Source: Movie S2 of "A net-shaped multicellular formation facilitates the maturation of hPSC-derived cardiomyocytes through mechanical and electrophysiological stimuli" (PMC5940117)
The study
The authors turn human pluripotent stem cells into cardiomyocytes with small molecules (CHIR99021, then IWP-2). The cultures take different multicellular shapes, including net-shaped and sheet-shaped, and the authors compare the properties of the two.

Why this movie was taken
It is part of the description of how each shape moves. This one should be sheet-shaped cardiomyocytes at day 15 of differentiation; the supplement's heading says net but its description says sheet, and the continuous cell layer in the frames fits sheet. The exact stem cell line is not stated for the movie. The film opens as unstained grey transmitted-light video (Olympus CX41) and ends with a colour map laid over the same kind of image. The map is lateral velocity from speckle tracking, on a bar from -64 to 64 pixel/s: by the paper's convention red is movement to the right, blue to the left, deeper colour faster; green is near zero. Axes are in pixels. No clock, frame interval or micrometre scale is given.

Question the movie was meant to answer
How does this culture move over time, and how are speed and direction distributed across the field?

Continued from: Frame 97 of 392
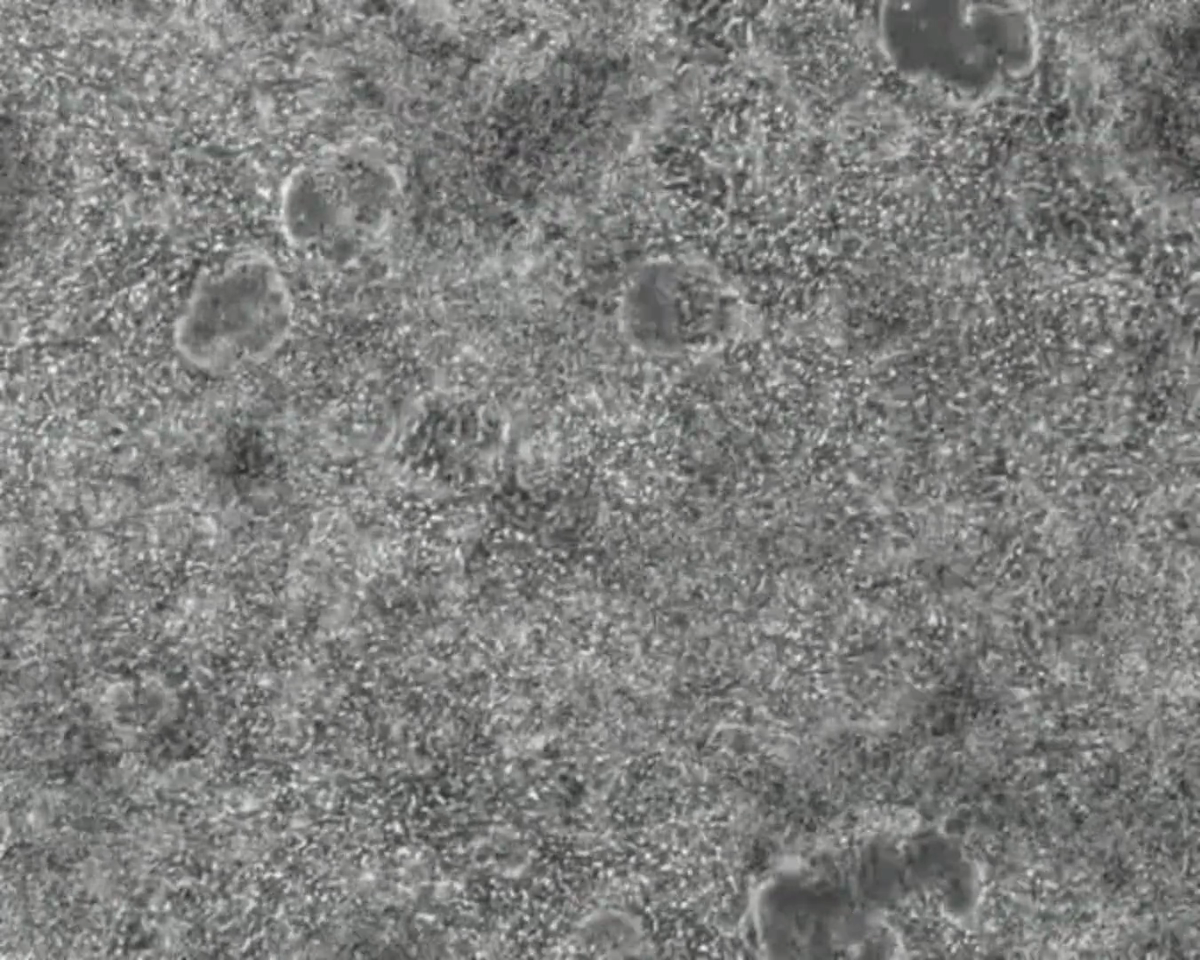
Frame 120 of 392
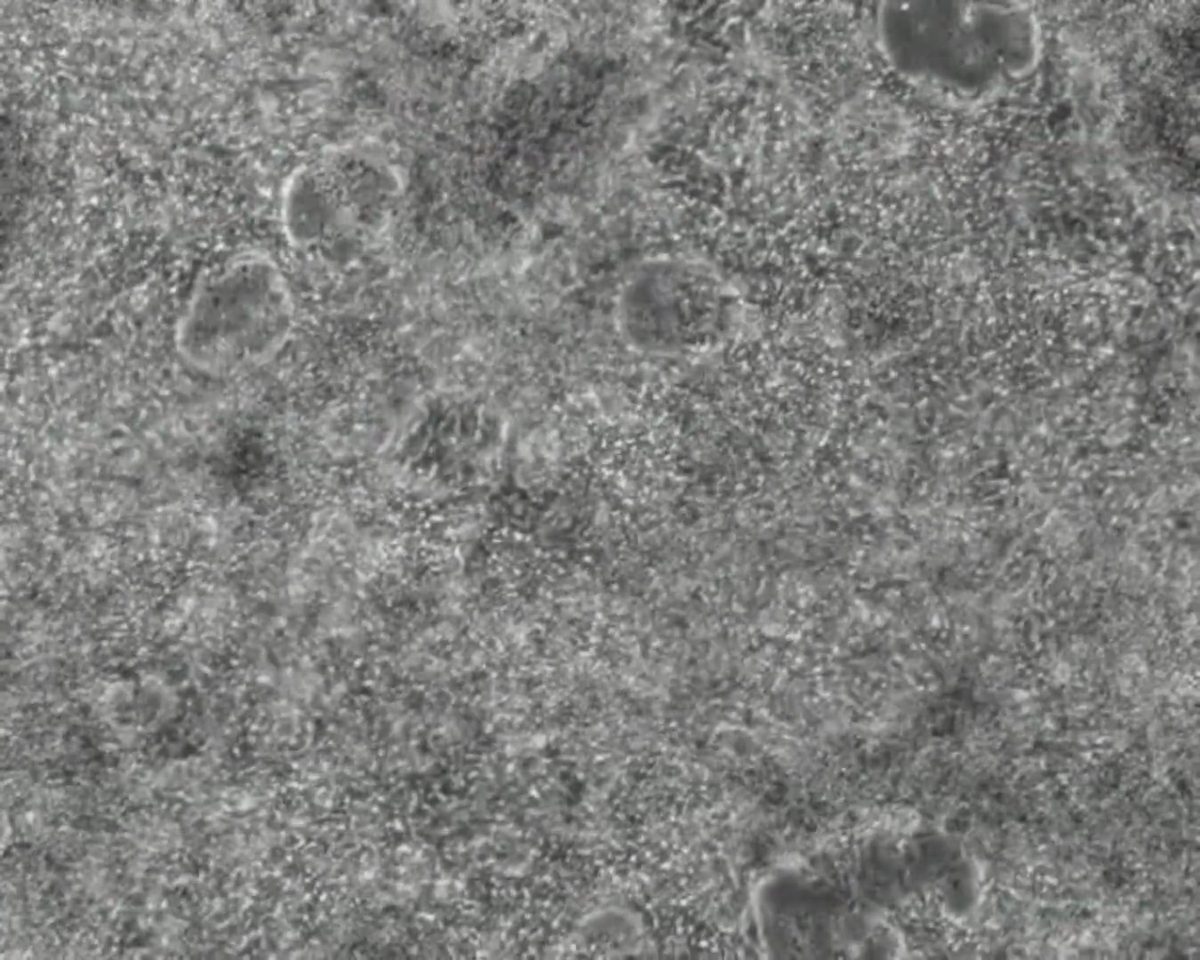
The sheet rests until frame 109 and then makes a third contraction. Lower-left cells pull left at about frame 110, the central band follows by 112 and the right side by 113 to 114. From about 114 to 119 the tissue is held near peak shortening: the lower left and central band lie far left, including the left rim of the middle patch, and the upper-left patches are drawn right. At frame 120 the lower-left cells and central band have begun to recoil while the right side moves rightward.

Three beats now start at frames 46, 79 and about 110, a spacing of 31 to 33 frames, each spreading from the same side in the same order. Regular spontaneous pacing of a coupled sheet explains this best, with the pacemaking cells at or beyond the lower-left edge of the field. Motion alone does not identify them.

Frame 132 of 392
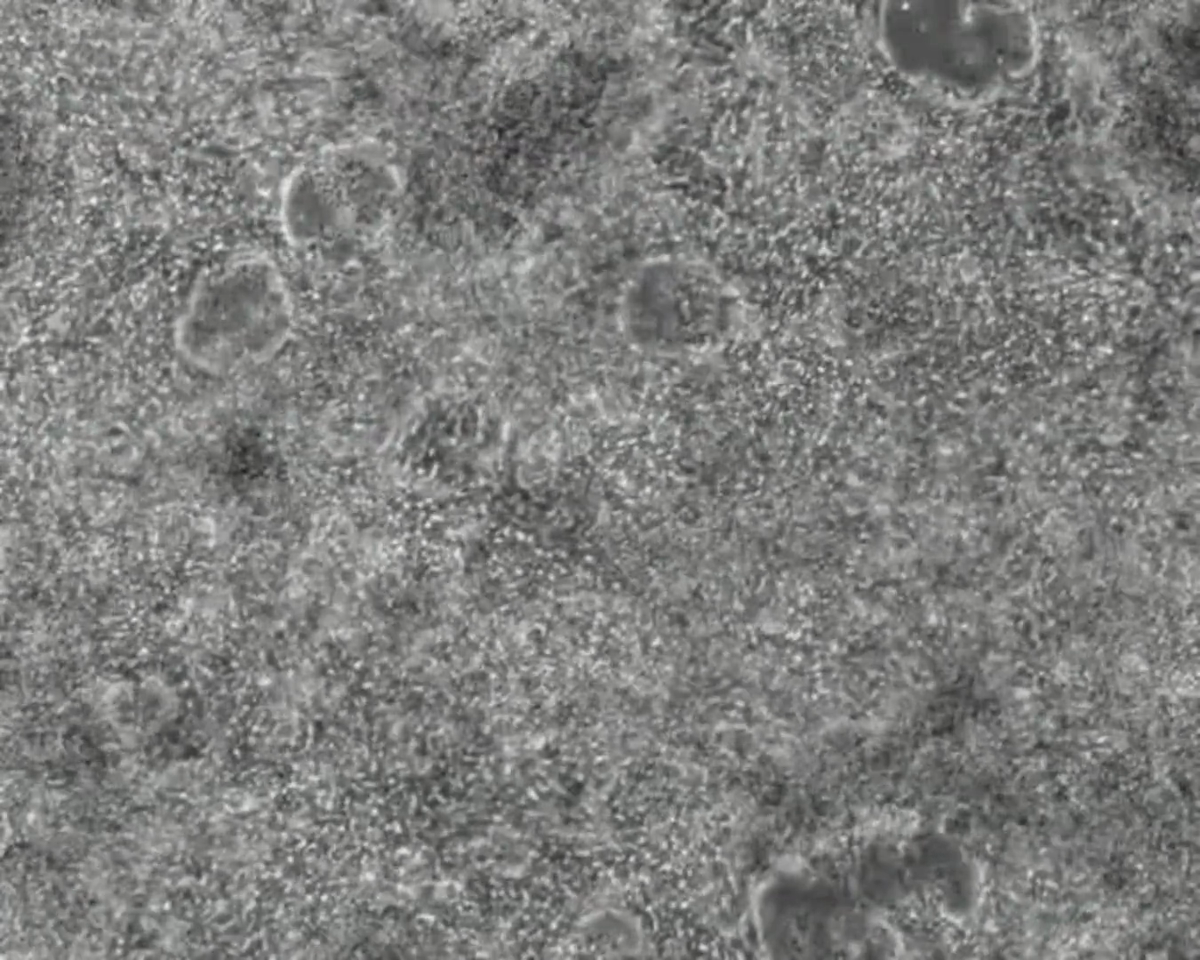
The third beat relaxes. The left and central cells recoil quickly and have lost more than half of their shift by about frame 123, while the right side is still near its furthest displacement at 121 to 122 and lets go over the next few frames. By frame 132 only a small remnant is left anywhere. The middle patch's left rim has returned to the right and the upper-left patches to the left, so the cells between them have stopped pulling inward.

The beat is nearly a copy of the first two, with the same regions moving in the same directions and a peak displacement that agrees within about 5 per cent. Such repeatability means the pattern is set by the tissue itself, by its activation order, its attachments and the arrangement of contractile cells, rather than by chance in each beat.

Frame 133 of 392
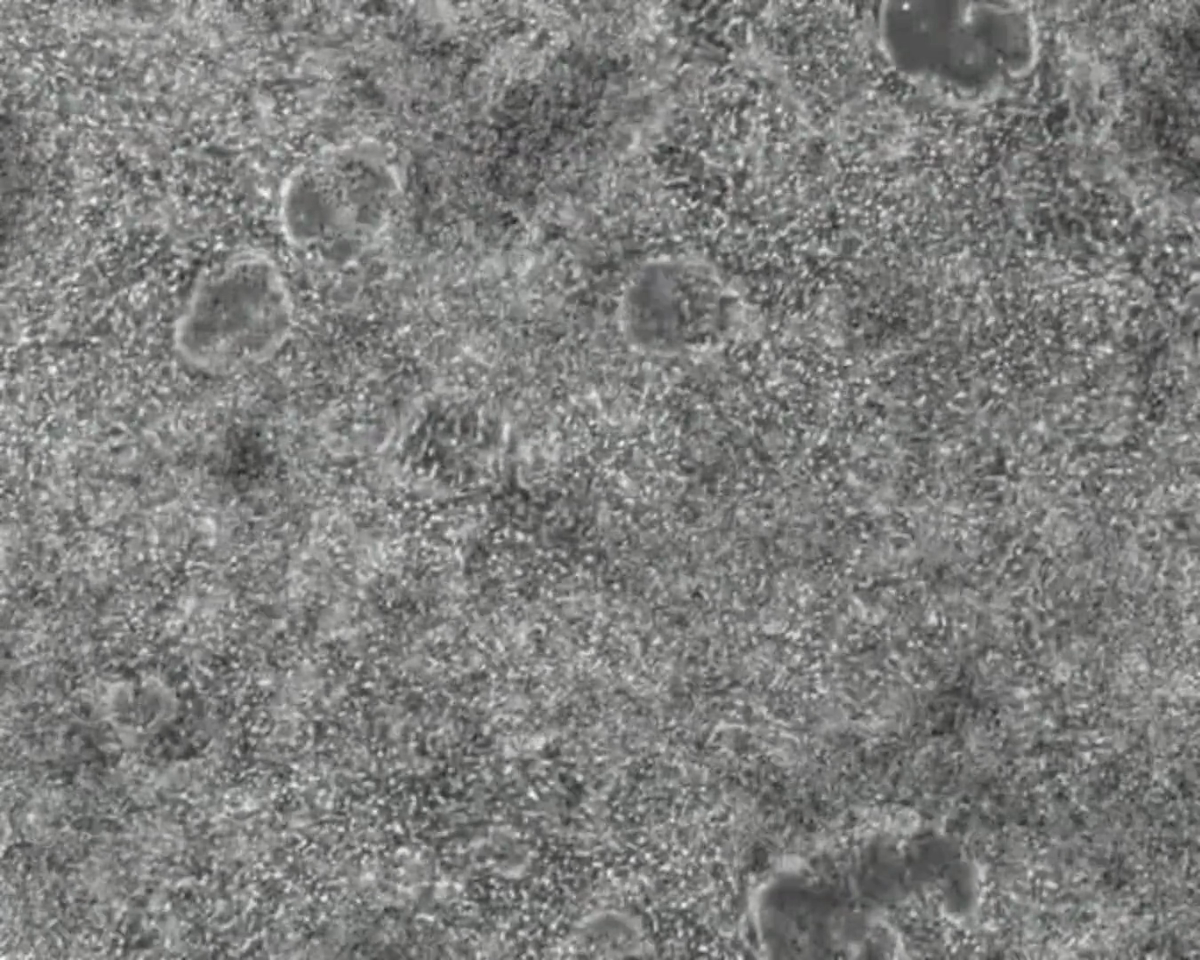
The sheet is in diastole after its third beat. The granular texture sharpens across the whole layer at once, an image refresh, and the last small offset left at frame 132 goes with it. The patch rims, the dark spot and the streaked cells near the centre lie where they did between the earlier beats, so the cardiomyocytes are exerting little net pull and the layer has not crept. A pull passed through cell junctions would shift these landmarks relative to one another, and none does here.

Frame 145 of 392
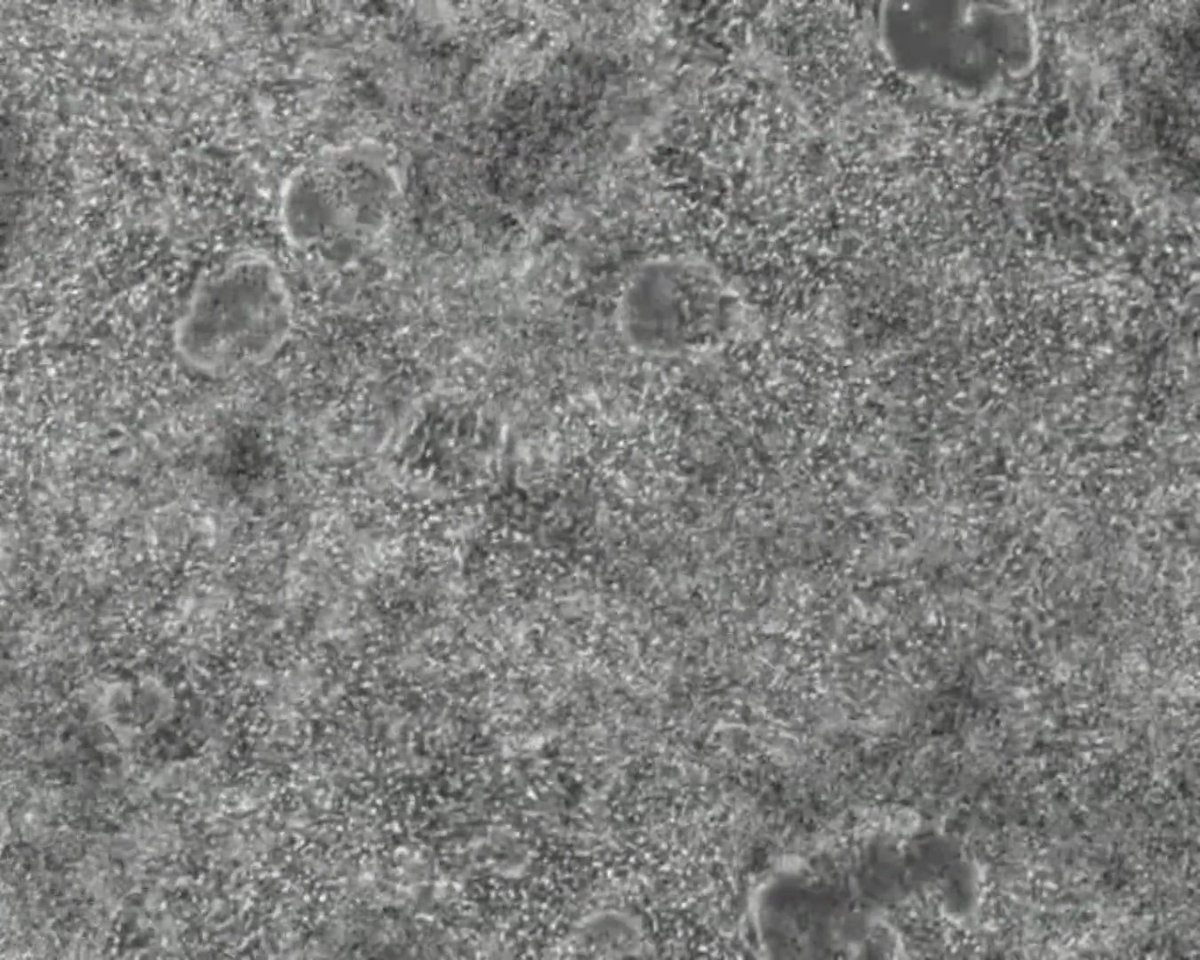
The sheet rests until frame 142 and begins a fourth beat at 143. Lower-left cells, including the small faint patch there, jump left and reach about 0.3 per cent of the field's width by frame 145. The streaked cells near the centre and the left rim of the middle patch are also moving left by then, while the right side has hardly moved and the upper-left patches have not yet been drawn right. This is the early stage of the contraction seen three times before, caught as the front enters the centre.

The four onsets fall at frames 46, 79, about 110 and 143, some 32 frames apart on average. The regular spacing and the repeated left-to-right order fit spontaneous excitation entering from the lower left and spreading through gap junctions, though neither voltage nor calcium is recorded.

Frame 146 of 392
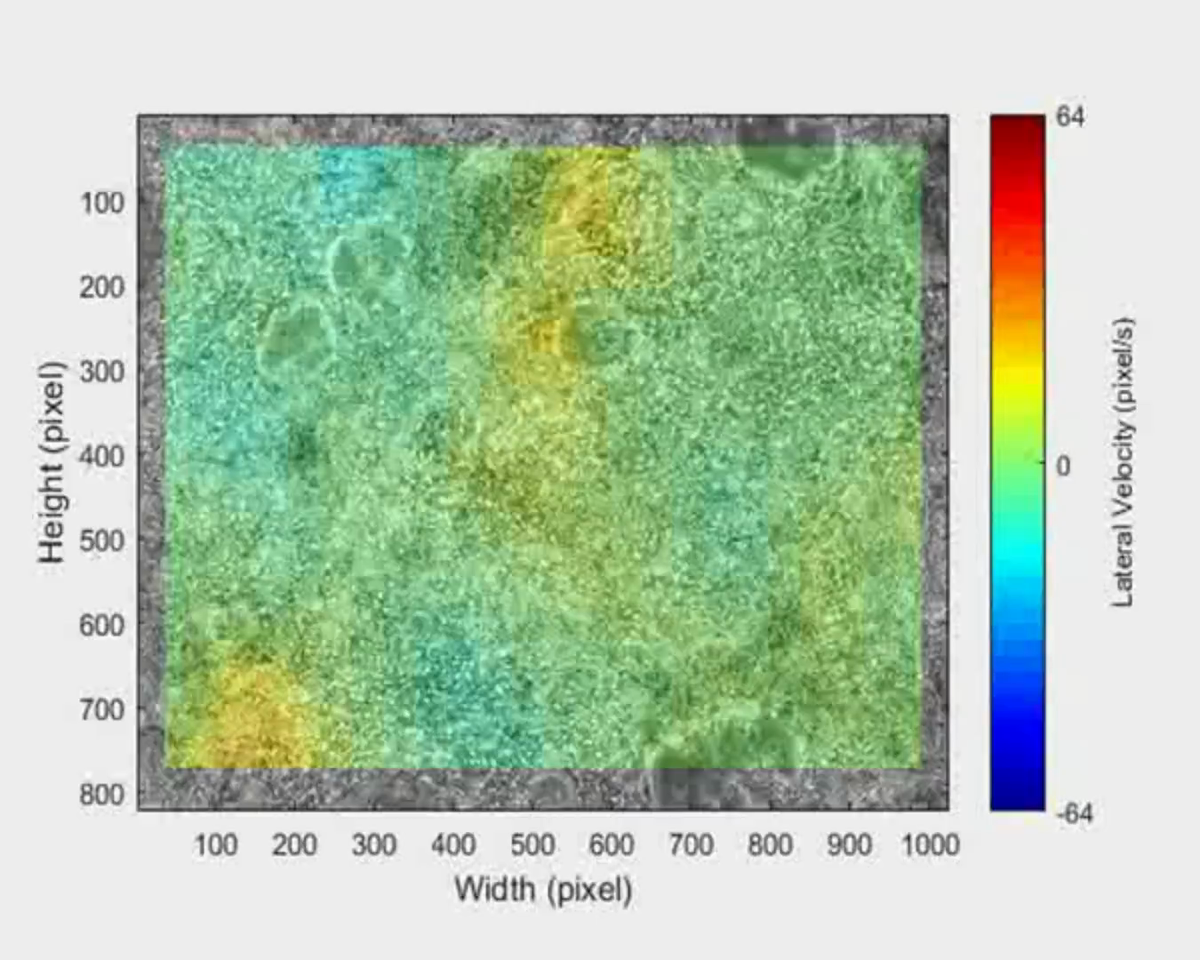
The mapped sheet is relaxing, with different regions recoiling in opposite directions. The film has cut to the velocity map of the same field, and the mapped moment does not continue from frame 145, when the tissue was starting to contract. Cells in a band from the upper border, past the left side of the middle patch, into the centre move right at about 10 to 16 pixel/s, and lower-left cells move right at up to about 20. The upper-left cells, the left flank and cells below the centre drift left at about 5 to 12 pixel/s, and the right side is nearly still.

These are the directions in which the same regions recoiled after each beat of the unstained film: lower left and central band rightward, upper left leftward. Falling active force and elastic recoil on the left and centre, before the right has started, therefore explain the map better than a new contraction. The map shows only lateral motion.

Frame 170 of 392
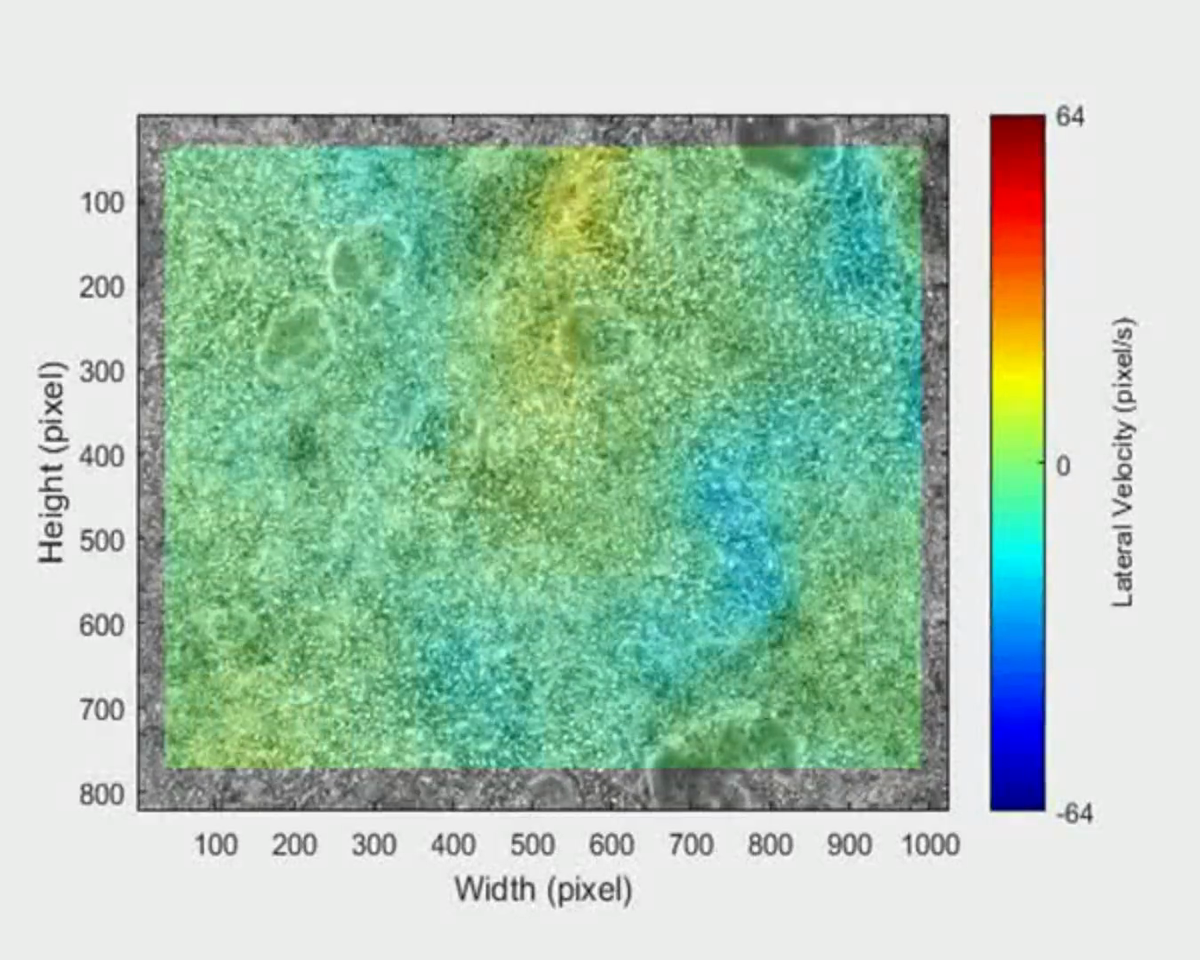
Relaxation passes from the left and centre toward the right. The map changes near frames 158 and 170 and is held in between. At 158 cells at the top of the central band recoil right at about 25 pixel/s and upper-left cells move left at up to about 18, while the lower-left cells are already slowing. By frame 170 the band has slowed to about 10, the lower left is almost still, and cells right of centre and along the upper-right flank move left at about 15 to 20.

The same order ran through each relaxation of the unstained film, in which the right side returned leftward last from beyond its resting position. Each map step resembles the change between neighbouring frames there, so the map is probably that motion slowed about twelvefold. Regions that contract first probably also relax first; passive lag of tissue tethered to its neighbours could add to the delay.

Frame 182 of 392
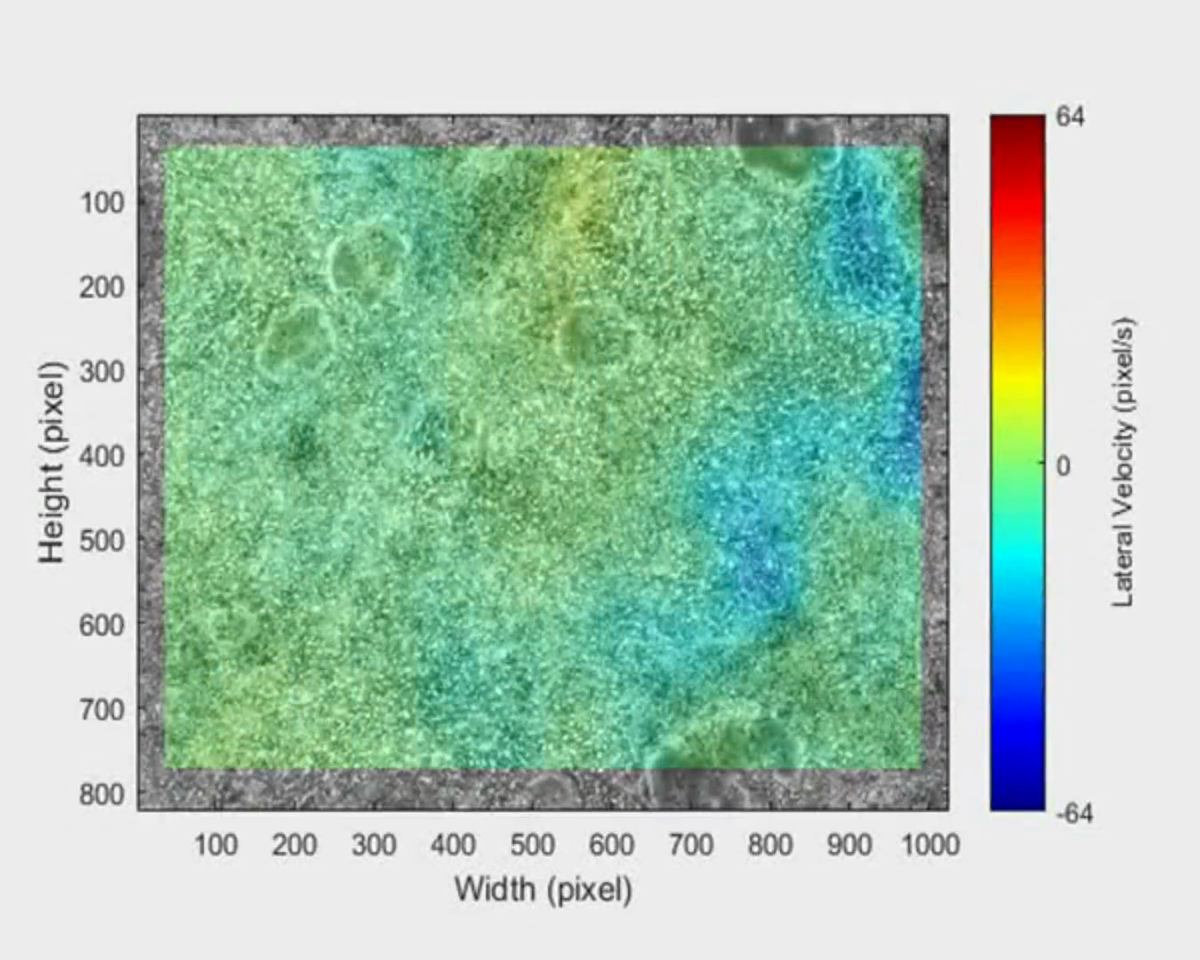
The right side of the sheet now carries most of the lateral motion as the relaxation reaches it. At frame 182 the central band has nearly stopped and the lower left is still, while cells right of centre and along the upper-right flank move left at about 20 to 25 pixel/s and a strip at the right margin at nearly 30. The leftward regions join into one continuous domain, as expected of tissue moving together through its junctions.

In the unstained beats these right-hand cells ended the contraction to the right of their resting positions, so leftward motion here returns them to rest. Their late start suggests later activation and therefore later calcium decline on this side, with passive drag from the already relaxed centre as an alternative. The fastest strip lies at the edge of the tracked field, where velocity is least certain.

